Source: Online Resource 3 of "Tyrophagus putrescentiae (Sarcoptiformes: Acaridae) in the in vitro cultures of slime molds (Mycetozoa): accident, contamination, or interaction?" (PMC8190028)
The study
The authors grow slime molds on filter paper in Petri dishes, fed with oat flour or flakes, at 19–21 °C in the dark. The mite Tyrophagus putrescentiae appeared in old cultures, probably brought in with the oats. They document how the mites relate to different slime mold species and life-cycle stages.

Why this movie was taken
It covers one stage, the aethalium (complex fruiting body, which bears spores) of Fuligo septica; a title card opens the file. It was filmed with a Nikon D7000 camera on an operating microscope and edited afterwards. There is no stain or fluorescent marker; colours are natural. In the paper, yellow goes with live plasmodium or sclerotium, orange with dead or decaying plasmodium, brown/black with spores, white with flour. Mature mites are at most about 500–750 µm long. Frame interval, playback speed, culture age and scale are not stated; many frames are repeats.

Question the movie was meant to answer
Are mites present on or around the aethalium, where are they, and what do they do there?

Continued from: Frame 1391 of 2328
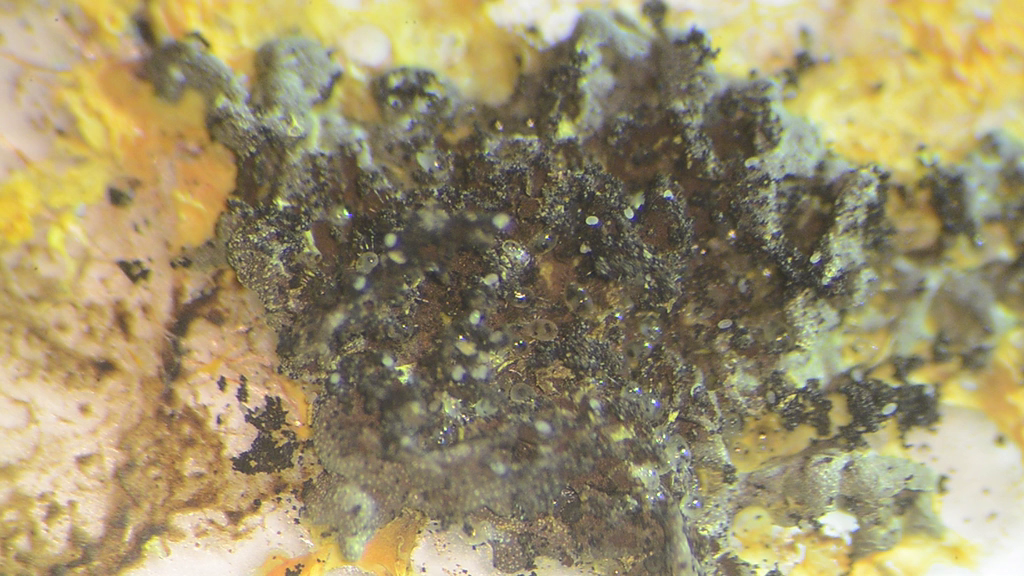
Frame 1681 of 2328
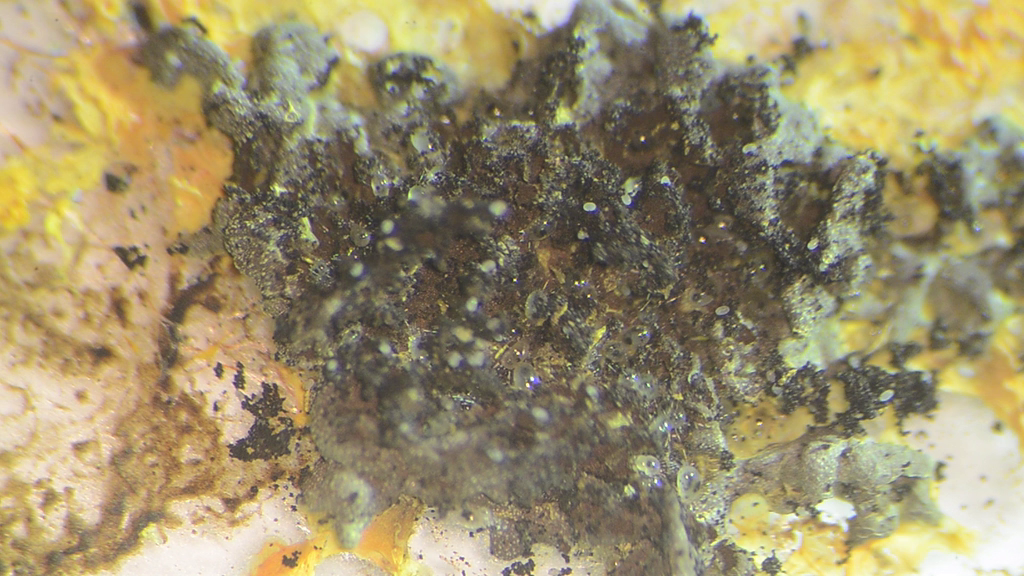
Several mites crowd the lower margin of the spore mass from the start of this interval, and one of them becomes the most active animal in view. It rears up from beside the crust remnant, stretches to its full length with fine setae showing, swings over and settles again next to its neighbours. Mites this close together could be sharing food or shelter, but nothing shows mating.

In the upper left, a large mite comes out over the crust, reaches a raised spore clump and slides out of sight behind it. Near the centre, dark spore clumps and a pale flake are shoved aside, and a clear mite then stands in the gap. The mites thus burrow through loose spores and shift them, which could break up the mass and dust their bodies with spores, although no spores are seen carried off.

In the right half, an egg-sized oval is displaced by about two of its own lengths beside a mite with dark inner spots, whereas another close by, and those on the upper spores, stay fixed. Either some eggs are loose enough to be pushed or this one is an eggshell or grain. Feeding on spores is still not shown, but disturbance of the spore mass is.

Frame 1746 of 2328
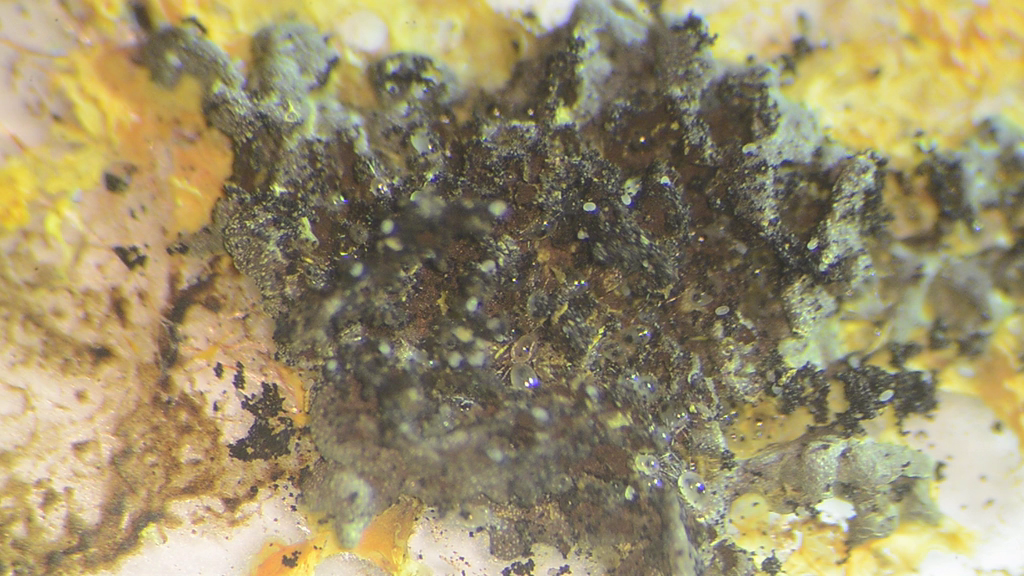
The mites stay in their patches and shift posture more than place. Near the centre of the spore mass, a clear, rounded body with a single strong glint holds its spot, while a second translucent body gradually becomes distinct right against it. Only small glints marked that site before, so this is probably a mite rising or backing out from among spores and threads, and it then lingers there. At the lower margin, the two large bodies remain neighbours. The outer one tilts more obliquely and edges slightly away, with its glints shifting over its surface, so it is alive and turning on the spot.

Close pairs now occur at two sites, which may mean mites gather where food or moisture is good. Guarding or mating cannot be excluded, but neither body joins the other in a recognisable mating posture, and no mouthparts are visible.

The matte ovals remain fixed, and the spores and crust show no visible loss, so feeding is still unproven.

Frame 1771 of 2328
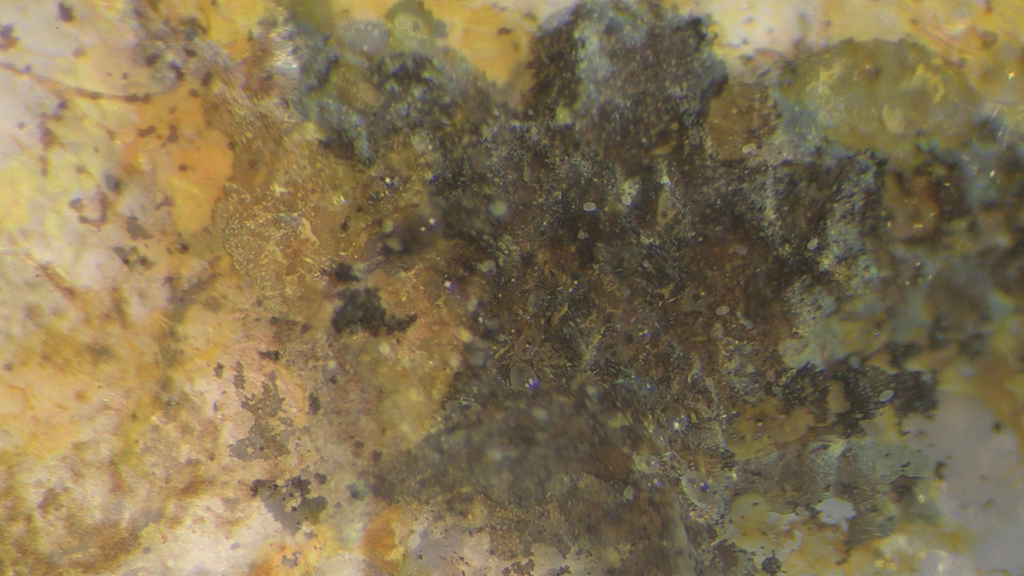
The mites show almost no new activity before this view ends. The close pair near the centre of the spore mass and the two neighbours at the lower margin hold their places, as mites pausing at a food or shelter site would. One small clear body in the upper left of the spores loses its sharp glint within a few frames while the crust beside it stays unchanged. It may be a mite turning or sinking among spores and threads, but a slight tilt of a shiny cuticle would look the same.

The view then dissolves into another shot. The apparent replacement of spores by plasmodium-tinted material on the left is therefore neither grazing nor regrowth, and mites fading there have not left. The incoming shot seems to show more of this tissue, probably dead or unconverted plasmodium, dotted with small dark patches that are probably spores. If mites appear there, they may be using leftover plasmodium as well as the spore mass, but none can yet be identified.

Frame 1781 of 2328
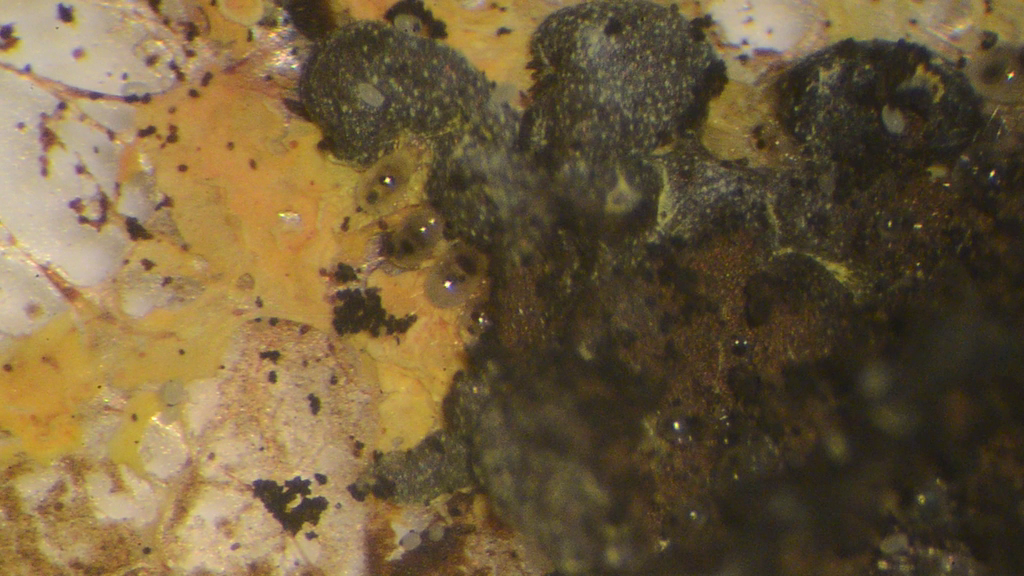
Mites probably line the border where the spore mass meets leftover plasmodium. The dissolve has ended on another view, so the change of scene is not growth or grazing. Three rounded, translucent, glinting bodies now sit close together there, resolving my earlier failure to identify mites in this shot. They hold their places once the view clears, so they may be resting or feeding quietly.

Dark blobs show inside their outlines. Over pale plasmodial tissue they are less likely to be the spore mass showing through, so the case for gut boluses, perhaps containing spores, improves. Spore clumps lying underneath could look the same, and no bite is visible.

The neighbouring tissue has the tints of both living or sclerotized and decaying plasmodium, suggesting that fruiting left some of it unconverted. Dark specks scattered over it could be shed spore clumps, mite-carried spores or faecal pellets. Pale ovals on the granular, lobed spore mass may be eggs.

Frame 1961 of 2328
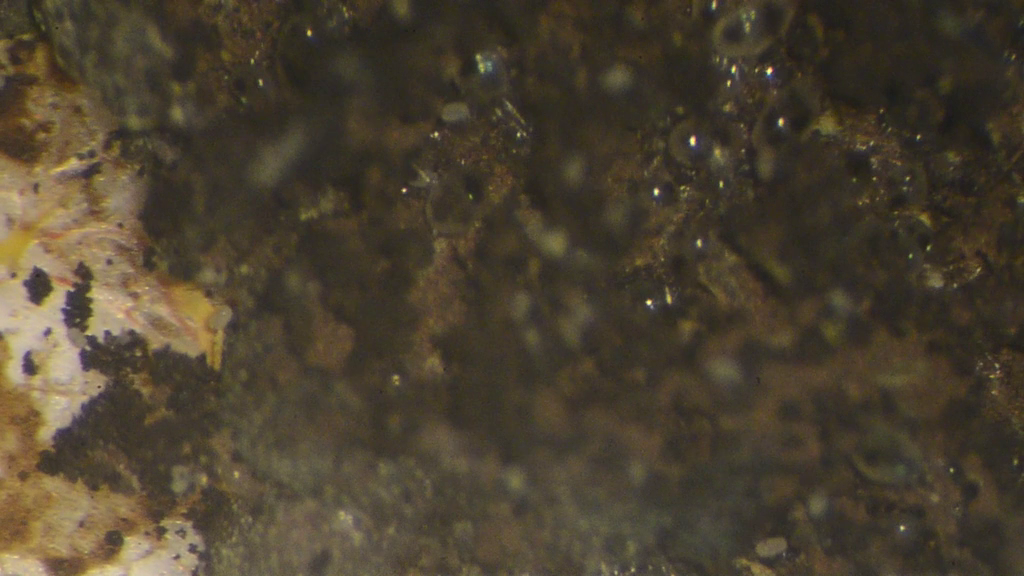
The mites rest at the border with leftover plasmodium, and at least one on such residue is alive. The three translucent bodies keep their places, glints and dark inner spots until the view moves. A smaller one, on a pocket of residue between two lobes of the spore mass, turns slightly: its two dark spots move together, by more than half the gap between them, across the fixed tissue. They therefore lie inside the animal and are probably gut boluses, as food shows through the transparent bodies of acarid mites (PMC3014745), though their content cannot be read. The three still neighbours look the same, so they are most likely resting or quietly feeding mites. Other glints in the spore mass shift in the same interval.

The camera then sweeps along the aethalium, smearing every glint in the same direction, so none of this displacement is walking. Farther into the spore mass, a loose group of rounded, glinting bodies comes into view, several with dark centres. Mites therefore probably occupy the interior more densely than this border, perhaps for food or humid shelter. Pale matte ovals, including one on residue at the spore edge, are egg candidates. No bite is seen.

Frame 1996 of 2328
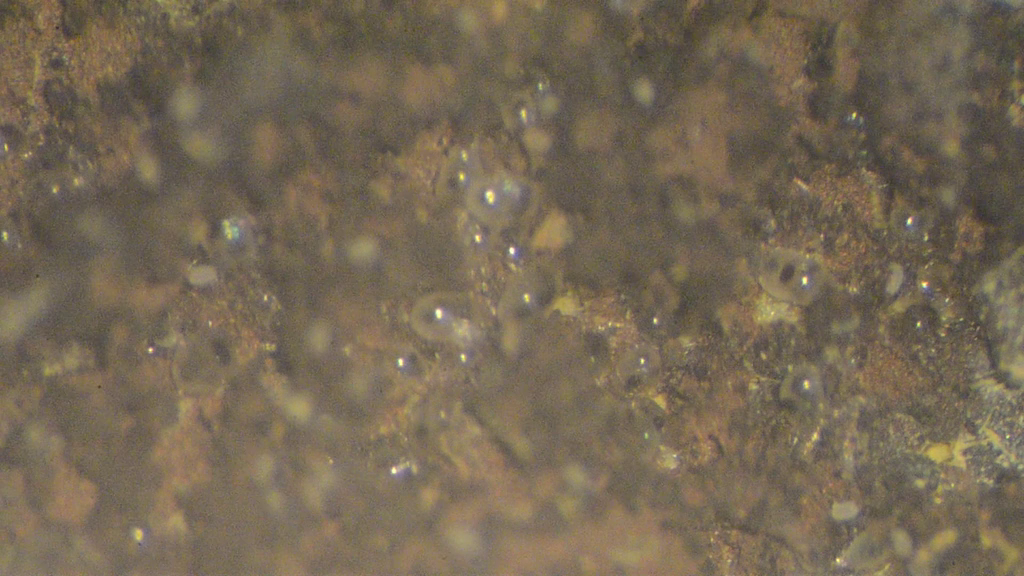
The mites stay put in the interior of the aethalium while the view slides deeper into it and settles. The glinting bodies entering at the last note keep the same spacing from one another and from the matte oval beside them, so the streaked glints reflect camera travel, and no walking is evident. Such stillness suits resting or quietly feeding mites, but droplets cannot be excluded for each body.

Clear, rounded bodies are more numerous here than at the plasmodial border, supporting denser occupation of the interior. They sit where spore clumps mix with material tinted like decaying plasmodium, which could offer soft food, microbes and humid crevices together. One body lying over pale residue keeps sharply defined dark spots inside its outline through the pan. They match the spots that moved with the small mite at the border, so they are probably gut boluses too, of unknown content.

Smooth matte ovals lie close to these bodies, as eggs laid among resident adults would, but no laying or biting is visible.

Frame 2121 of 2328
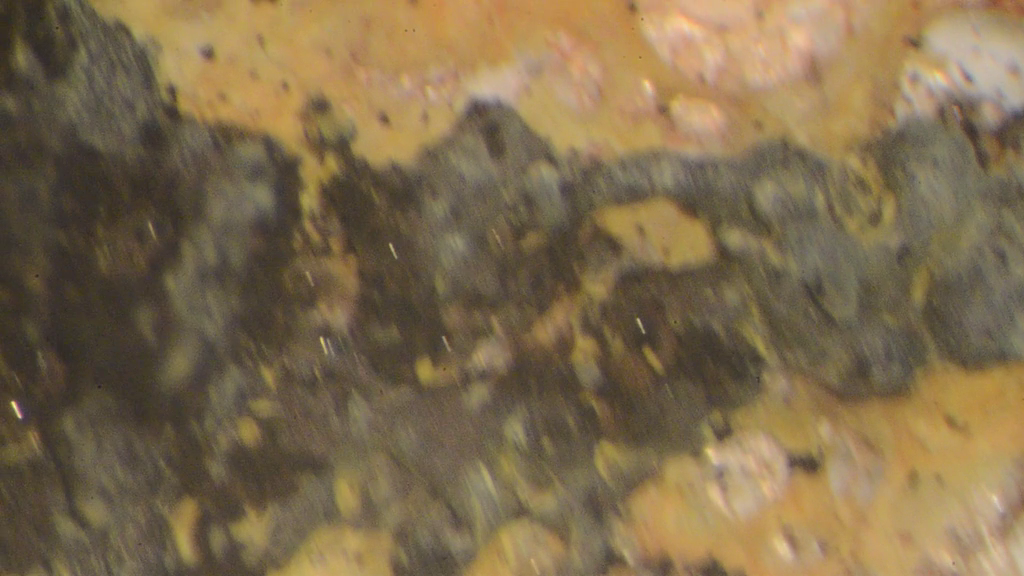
At least one mite in the interior is alive and moving, which revises my last reading of stillness there. Before the view travels, the lower of the two clear bodies near the crust shifts sideways and forward relative to the fixed matte oval, and its elongate outline emerges more fully, as if it were climbing out from among the spores. Beside the body with internal dark spots, a new glint appears, probably another mite surfacing. That body and its spots stay put, so gut boluses remain only a guess.

The camera then pans to the aethalium's edge, so the streaked glints are not walking. Here the grey, granular spore-and-crust material meets a broad, smooth sheet with the tint of live or sclerotized plasmodium, probably tissue that never became spores. Glints remain mostly within the spore mass. No mite is recognizable on the sheet, whose pale rounded lumps may be flour or dried residue, though blur could hide transparent animals. Dark specks there could be spores spilled by breakage or carried by mites.

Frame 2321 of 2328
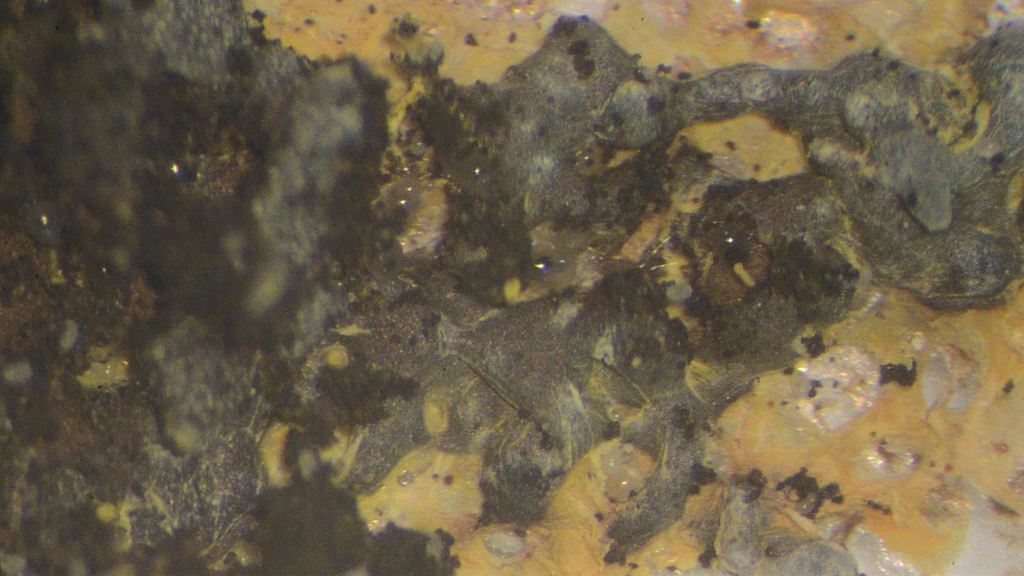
Mites remain active inside the aethalium to the end of the clip. Once the camera settles, a large translucent body between a pale ovoid and a strip of plasmodial residue stays nearly in place, while the fine bright streaks beside it swing and spread against fixed surroundings. They fit the long, flexible setae of *Tyrophagus*, so this is probably a mite adjusting its posture, perhaps while probing or feeding with its mouthparts out of sight. Another strip of the same residue, running down from the plasmodial sheet among the spores, is the busiest place: dark spots like the gut contents seen before hold their places on it for most of the take and then go, as two glints travel along it. This is probably a mite or two leaving residue on which they had been resting or feeding.

Among the spores to one side, two more glints creep in steady directions, as on slowly walking mites, and one above a small pale lump disappears. A few glints never move, so they could be droplets or resting mites.

The smooth, wrinkled sheets now in focus look like dried cortex with spores exposed between them. Spore-like clumps lie on the leftover plasmodium, but no mite carries any there. Active occupation of spores and residue is clear; spore feeding and dispersal remain unproven.

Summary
*Fuligo septica* ends its feeding life by converting plasmodium into an aethalium, a spore mass with threads under a brittle crust. It can then resist an animal only passively. Here the crust is already open when the aethalium appears (frame 191), exposing the spores beside material tinted like leftover plasmodium. Translucent mites occupy the spore mass and a small marginal lump of such residue. By frame 361 one has pivoted and crept about a body length, and mites are shifting loose things: a spore clump slides over a pale flake, and an egg-sized oval is turned and loses its shape (361, 506). By frame 796 mites have walked and surfaced, and a group of ovals and curved pale pieces has been pushed about. By frame 1101 one mite has come out of a hollow under the crust and gone back, and a large body, nearly still since well before frame 361, has slid aside. Between frames 1391 and 1746 mites crowd the lower margin, burrow among spore clumps and move another oval. From frame 1781 a second view shows mites on residue at the border and deeper inside, moving at frames 1961, 2121 and 2321. The larger crust remnants keep their outlines, but loose spores are rearranged. Dissolves, camera moves and an unknown frame interval prevent estimates of speed or elapsed time.

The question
The movie answers this largely, except for feeding. Presence is clear: translucent bodies with seta- and leg-like streaks move against fixed landmarks (frames 361, 796, 1101, 1681, 2321). Location is fairly clear: mites are mainly in the exposed spore mass, in hollows under the crust and at the lower margin (1681), and some sit on lumps and strips of plasmodial residue (506, 1961, 2321). None was recognizable on the broad open plasmodial sheet, although transparent animals could be missed. What they do is partly shown. They pause, turn, walk, surface, burrow, push spore clumps and probably handle small ovals. Egg-like ovals suggest breeding, but no laying or hatching was seen. Dark spots that move with the mites are probably meals of unknown content. No bite, swallowed spore or spore-carrying mite is identifiable, so spore feeding and dispersal remain open.

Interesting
First, some egg-like ovals stay exactly in place (on an outlying dark patch and on upper spores), while others are turned, displaced or reduced to scraps beside mites (frames 361, 506, 796, 1681). Glued eggs and loose shells or grains could explain the difference, or mites may eat some eggs. I am fairly confident that objects are moved, but not about what they are. Collect and hatch the ovals, and film mites offered eggs, empty shells and oat grains.

Second, paired dark spots travel inside mites (361, 1961), so they are not spore clumps seen from beneath. Acarid mites without coloured food are transparent and food boluses show (PMC3014745), and this mite spreads fungal spores on its body and in faeces (PMC11205905). Whether these meals hold slime mold spores is unknown. Squash mites to look for spores, and test whether spores from faeces and body washings germinate.

Third, mites burrow in loose spores and use residue lumps, but were not seen on the smooth plasmodial sheet (361, 1681, 2321). Broken crust may open the way to food and shelter, and burrowing may loosen spores. Confidence is moderate for disturbance, and low for avoidance of the sheet. Compare mite counts and spore loss on intact and opened aethalia, and on live, sclerotized and dead plasmodium at equal humidity.

